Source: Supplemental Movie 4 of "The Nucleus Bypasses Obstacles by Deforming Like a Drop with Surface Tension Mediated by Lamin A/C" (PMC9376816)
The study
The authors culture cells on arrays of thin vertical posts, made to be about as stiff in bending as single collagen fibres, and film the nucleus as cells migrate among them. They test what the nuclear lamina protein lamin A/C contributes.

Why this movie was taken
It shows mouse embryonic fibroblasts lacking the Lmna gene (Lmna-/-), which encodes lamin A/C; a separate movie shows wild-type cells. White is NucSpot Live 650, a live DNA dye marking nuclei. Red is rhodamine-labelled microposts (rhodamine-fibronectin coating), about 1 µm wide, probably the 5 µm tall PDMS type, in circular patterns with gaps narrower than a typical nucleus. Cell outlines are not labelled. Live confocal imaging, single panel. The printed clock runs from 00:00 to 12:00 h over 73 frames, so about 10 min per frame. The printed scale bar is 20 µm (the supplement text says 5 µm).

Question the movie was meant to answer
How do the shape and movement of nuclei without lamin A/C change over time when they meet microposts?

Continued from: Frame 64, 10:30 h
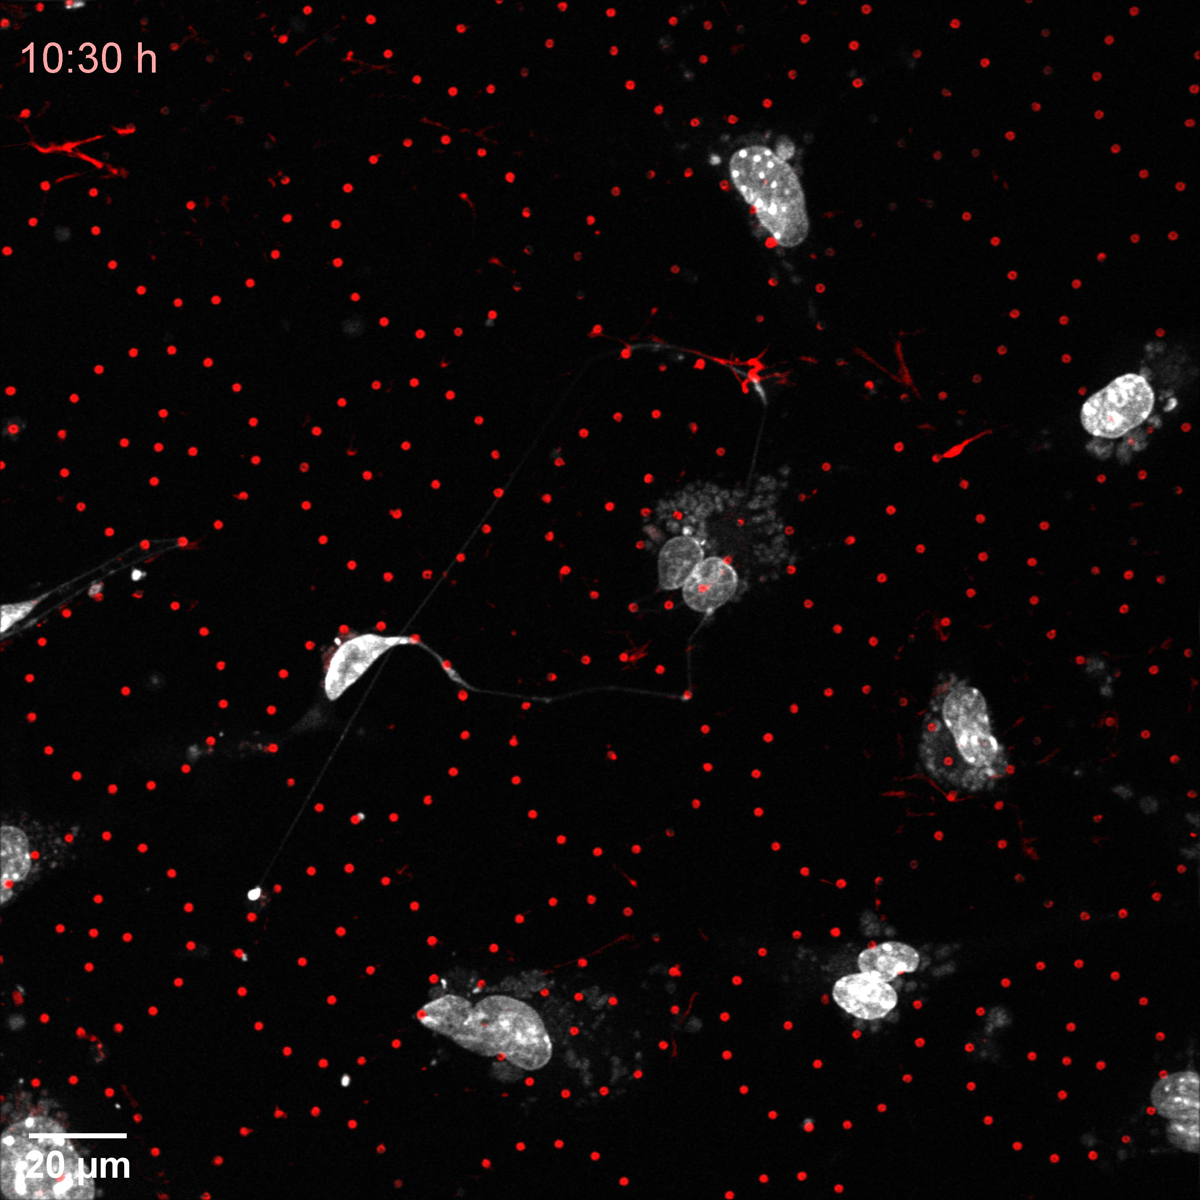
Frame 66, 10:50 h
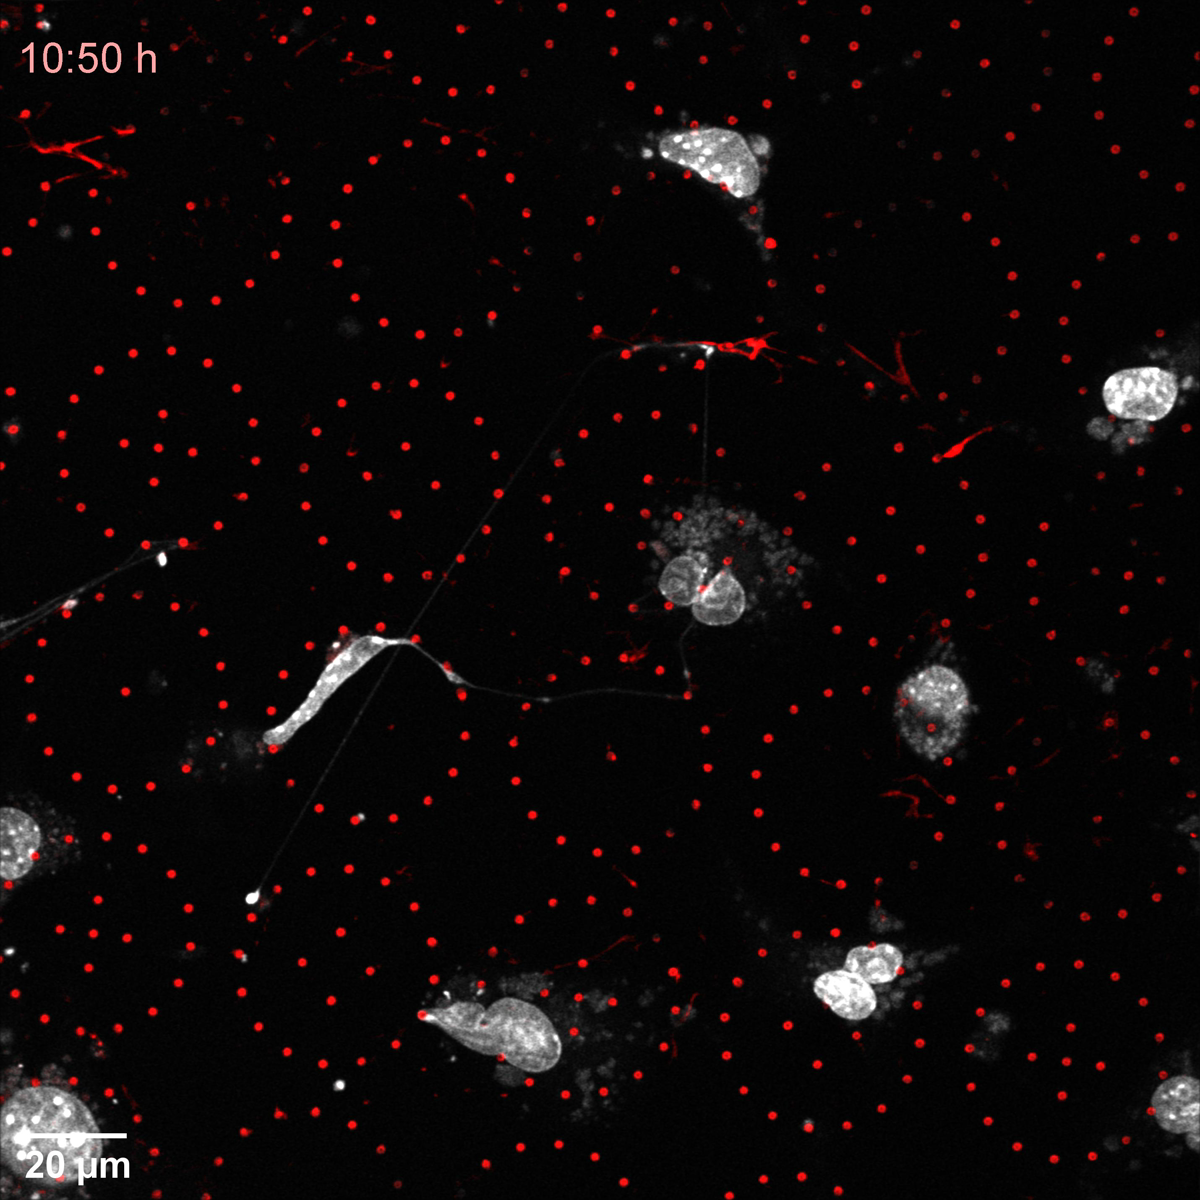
The thread-bearing fibroblast resumes its pull, supporting the idea that the dye ahead of it marked a growing protrusion. The nuclear front advances about 7 µm by 10:40 and 10 µm more by 10:50, reaching a post, while its rear stays braced at the bend. The compact body becomes a rod with chromocentres spread along it, so most of the gain comes from stretching.

The thread's upper corner slides about 10 µm inward by 10:40, then slows, and the nearby fibronectin straightens with it, again suggesting they are coupled. The thread stays continuous where visible, and its now straighter path through the central cell may run along the cleft between lobes. One lobe leaves the post it had enveloped and points toward another.

The upper nucleus releases its tip and moves about 14 µm, then flattens against other posts. The lower-right bodies stay pressed together with a clear crease and different dye brightness, even with no post in the crease, again favouring two touching nuclei. The bottom nucleus's held tip tapers further.

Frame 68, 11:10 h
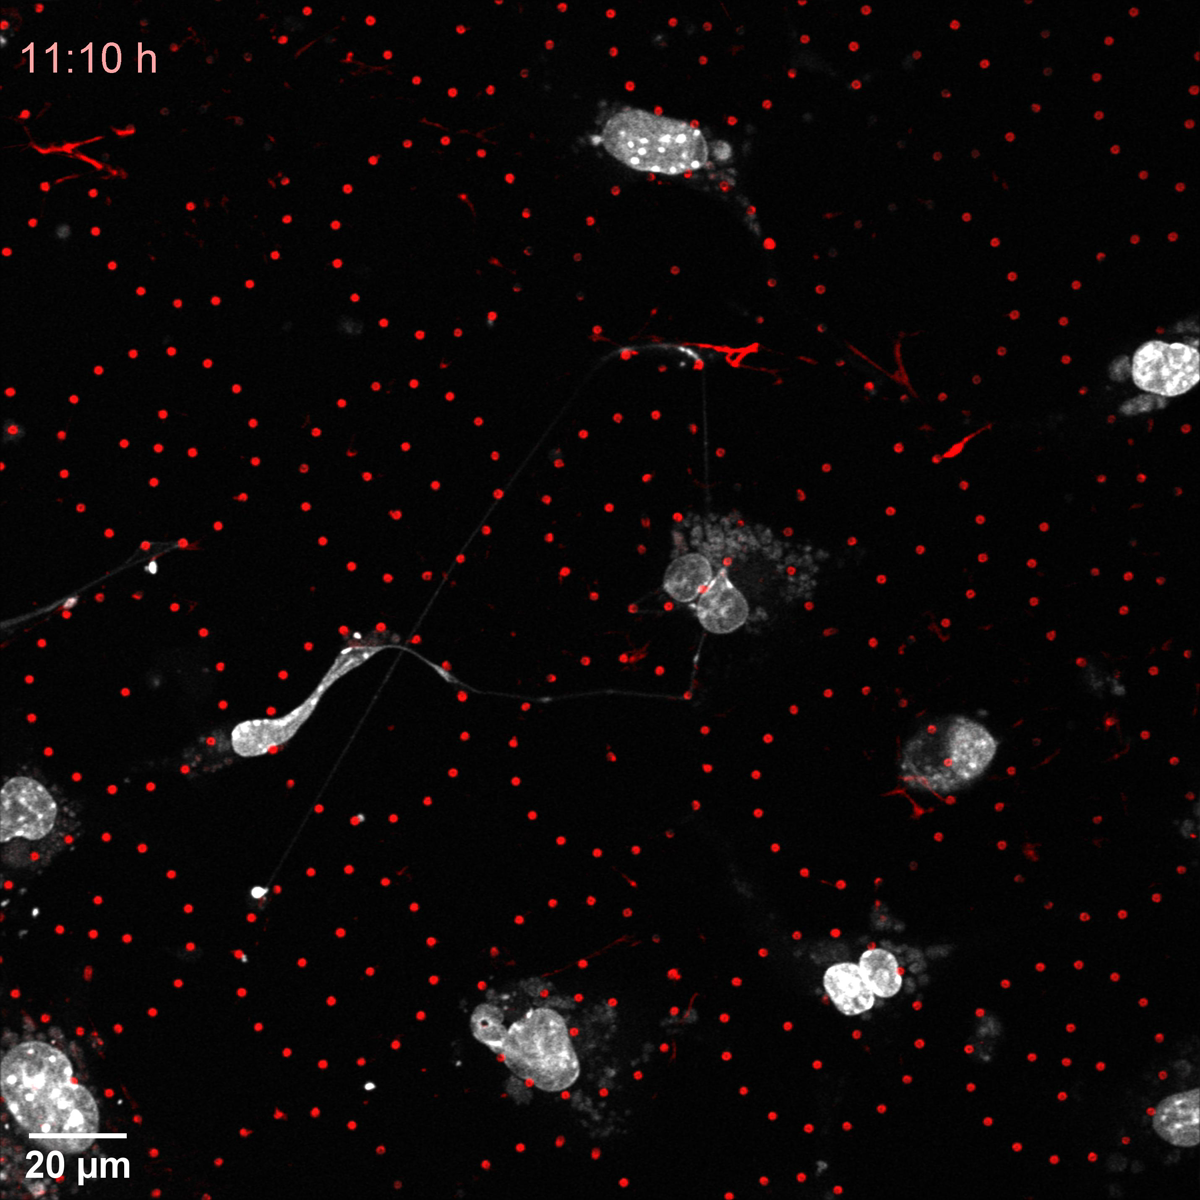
The thread-bearing fibroblast now turns stretch into transport, as chromatin drains into the nuclear front. The front gains only about 6 µm, but it swells into a bulb just past a post while the rear half thins to a neck with its bend still braced. This again fits an envelope pulled ahead and then filled. The thread's upper corner slides about 3 µm onto a post, and its knot creeps a little along the thread, so tension probably reaches that end. Beside the central cell, the thread's curved stretch pulls straight as the lobes shift away.

The bottom nucleus stays held until 11:00, then its tip lets go and recoils about 10 µm into a small round lobe with a dark hole, perhaps wrapped around a post. The upper nucleus travels about 12 µm and regains an oval shape, while the bottom-left nucleus becomes notched.

The formerly smooth oval nucleus's cell stays compact and shifts its nucleus to one side as nearby fibronectin bunches, suggesting contraction; rupture is not shown.

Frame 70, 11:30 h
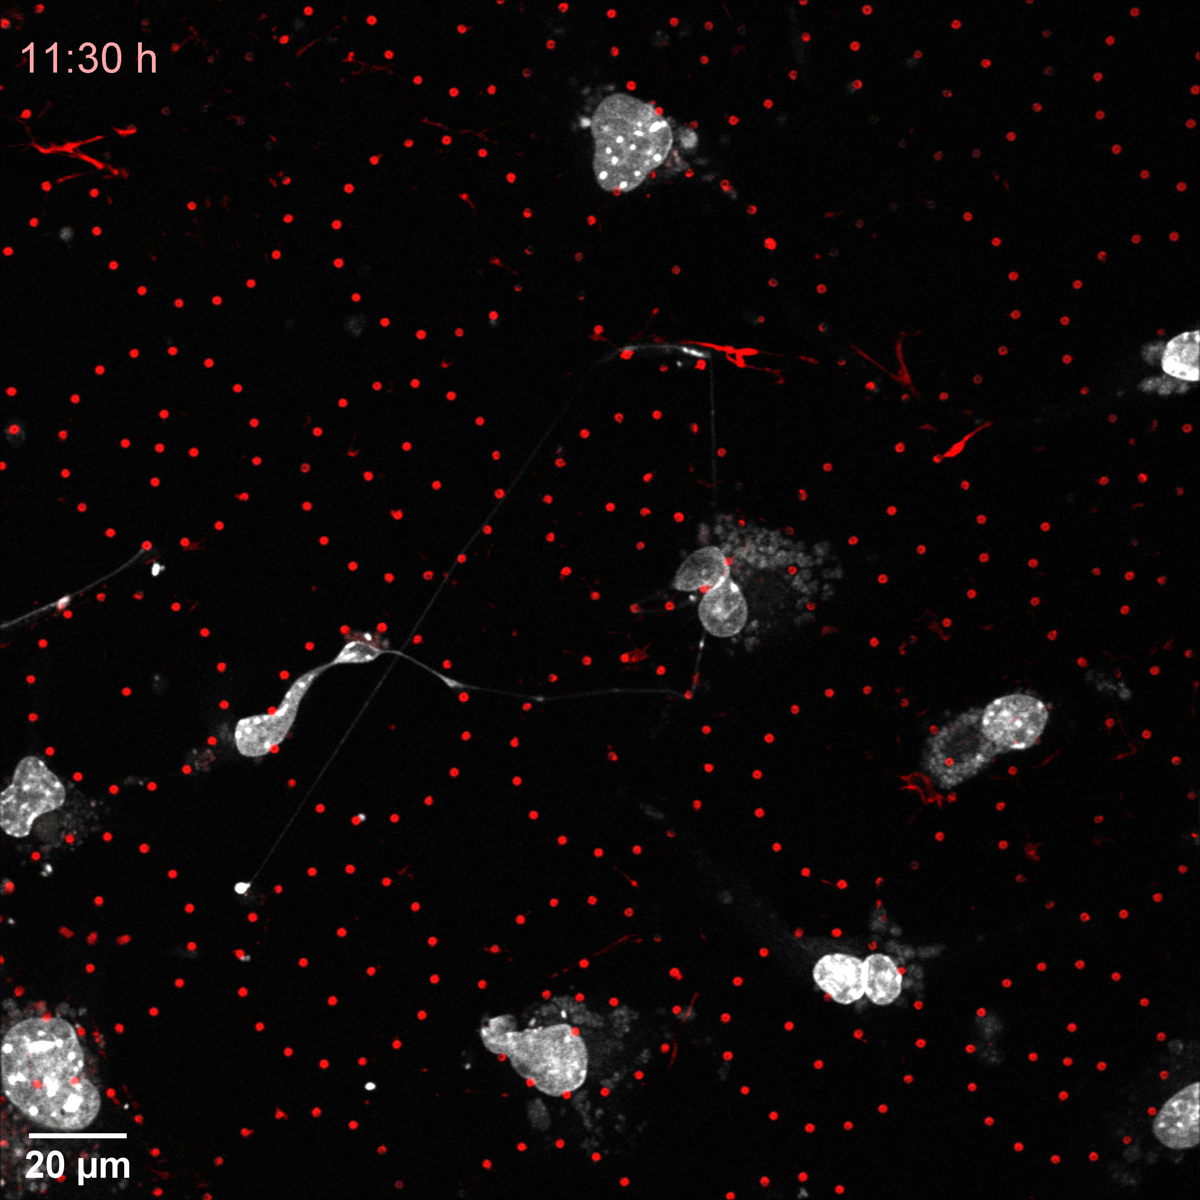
The compact right-hand fibroblast drives its nucleus forward again. The nucleus is still blurred at 11:20 but emerges sharp-edged and oval by 11:30, about 10 µm ahead. Fibronectin bunches behind it while its granular cytoplasm trails, which fits contraction followed by forward squeezing. The distinct outline and chromocentres suggest that it has come through largely intact.

The thread-bearing fibroblast makes no headway. The front of its nucleus broadens and curves around a post, but some chromatin collects in a small lobe at the braced rear bend as the neck between them thins. Drainage into the front, noted earlier, is therefore incomplete. The thread's upper corner shifts about 2 µm back outward and its knot moves about 3.5 µm, mostly sideways, so neither is simply being reeled in; local cell or matrix forces probably contribute.

The left nucleus's thin fold leaves its outer post by 11:20, recoiling about 7 µm to a nearer one. The central cell shifts away from its holding posts, and one lobe tapers back toward them. The upper nucleus bulges between posts, then fills out into a triangle, while the bottom nucleus's ringed lobe loses its hole.

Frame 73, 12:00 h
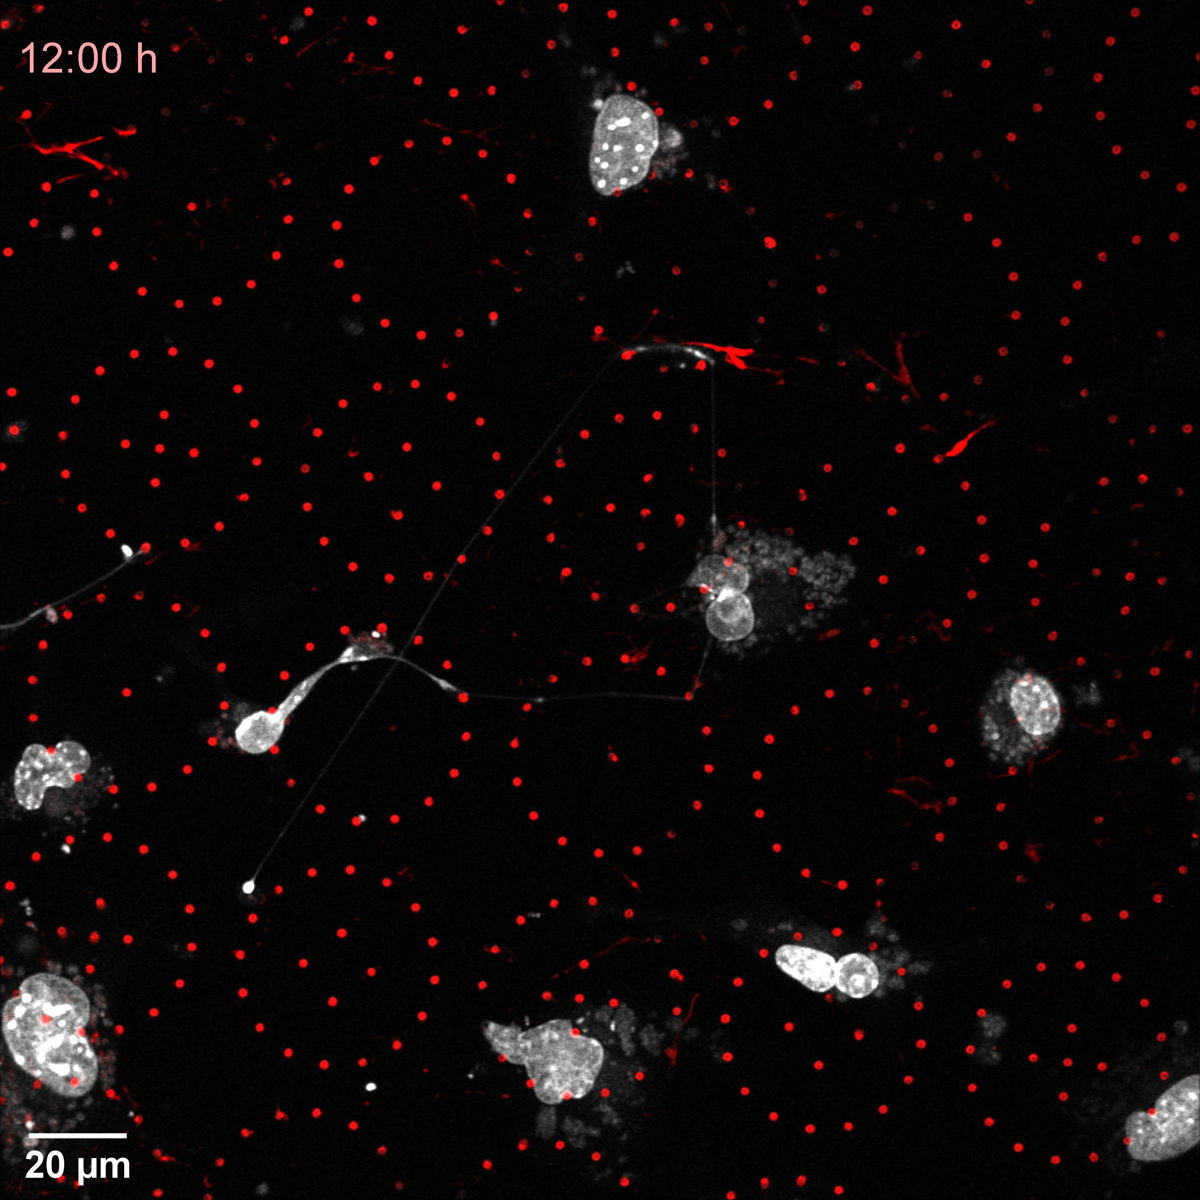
The thread-bearing fibroblast ends the recording still stalled. Its nuclear front rounds into a bulb against posts, broadens, then rounds again without advancing, while the braced rear lobe thins. Some chromatin probably still drains forward despite weak traction. The thread remains unbroken over nearly 300 µm. Its knot is drawn sideways until 11:50, then swings back about 3 µm into line with the thread, supporting an intermittent local pull at that end. A DNA-positive swelling appears where the thread enters the central cell; shifting chromatin or focus could explain it.

The right-hand fibroblast's nucleus advances about 5 µm by 11:40; by 11:50 its trailing cytoplasm has gathered around it, and the bunched fibronectin behind then loosens, consistent with rear retraction and adhesion release. The upper nucleus relaxes to an oval, whereas the left-edge nucleus folds around posts. The lower-right pair moves about 6 µm, its brighter leading body elongating while the crease between them persists. Capture and recovery therefore continue to the end, without a clearly shown rupture.

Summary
Each Lmna-/- fibroblast probably pulls on fibronectin and uses contractile forces to drag its nucleus through the posts. Without lamin A/C, the nucleus yields where a post blocks or holds it. Nuclei notched, folded into lobes, drew tails to held tips, then recovered when freed. Recoil often took one 10-minute interval (first upper nucleus, 02:00-02:10; right-edge nucleus, about 05:50), though that right-edge nucleus needed until 04:10 to round fully after its 03:50 release. This residual elasticity probably comes from B-type lamins, chromatin and the cytoskeleton; in isolated Lmna-/- fibroblast nuclei, stiffness at small extension is unchanged while stiffening at large extension is lost [PMC13640706].

Capture times varied. The central nucleus spent hours snagged as two lobes; its strands lengthened at 08:10 and shortened by 09:10. The right nucleus stayed pinned at two points until about 06:30, then recoiled.

The most extreme nucleus trailed a DNA-positive thread, over 50 µm at 01:30, about 200 µm at 05:10 and 300 µm at 07:40 (by the printed scale bar). Its body alternately stretched, folded and refilled, then stalled, with the thread still continuous where visible at 12:00. No rupture was clearly shown.

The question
When Lmna-/- nuclei meet microposts, they indent deeply, wrap around posts, split into connected lobes and snag, while the cell keeps pulling. Movement is stop-and-go: capture, stretching, abrupt release and partial or full rounding, often followed by recapture. At 05:10, posts lie in clefts of several nuclei; at 08:40, one nucleus is beaded between posts; at 10:10, others are oval, although the bottom nucleus is drawn to a tip. At 12:00, lobes and notches persist, although the lower-right double body may be two touching nuclei.

The movie answers the descriptive question clearly. It answers lamin A/C's role only partly: few nuclei are followed, envelope and cell edges are unlabelled, and wild-type nuclei are not shown here. In the companion wild-type movie most nuclei stay compact and convex (median solidity, the filled fraction of the convex outline, about 0.97 against 0.89 here), which supports a role for lamin A/C in keeping overall shape.

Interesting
1. A nucleus sustains a very long DNA-positive thread (05:10-12:00), and the left nucleus leaves a shorter one (10:10, 12:00). The long thread could be envelope-wrapped chromatin, or a chromatin bridge left by division. I am confident it persists, unsure of its origin. Labelling histone, envelope and membrane, filming from division and cutting it by laser would test this.

2. Chromatin seems to fill a front already pulled ahead: a dim bulb at 09:20, chromocentres along the arm at 09:30, a swollen front at 11:10. Envelope traction may precede chromatin flow. Confidence is moderate because focus changes brightness. Volumetric imaging of labelled chromatin and envelope, with LINC complexes disrupted, would test it.

3. The thread moves with fibronectin strands, and its route bends toward the central cell (08:40-10:10). Matrix or a neighbour may therefore load the nucleus through a tail. Joint movement is fairly clear, attachment uncertain. Membrane and adhesion labels, plus ablation of single strands, would test it.

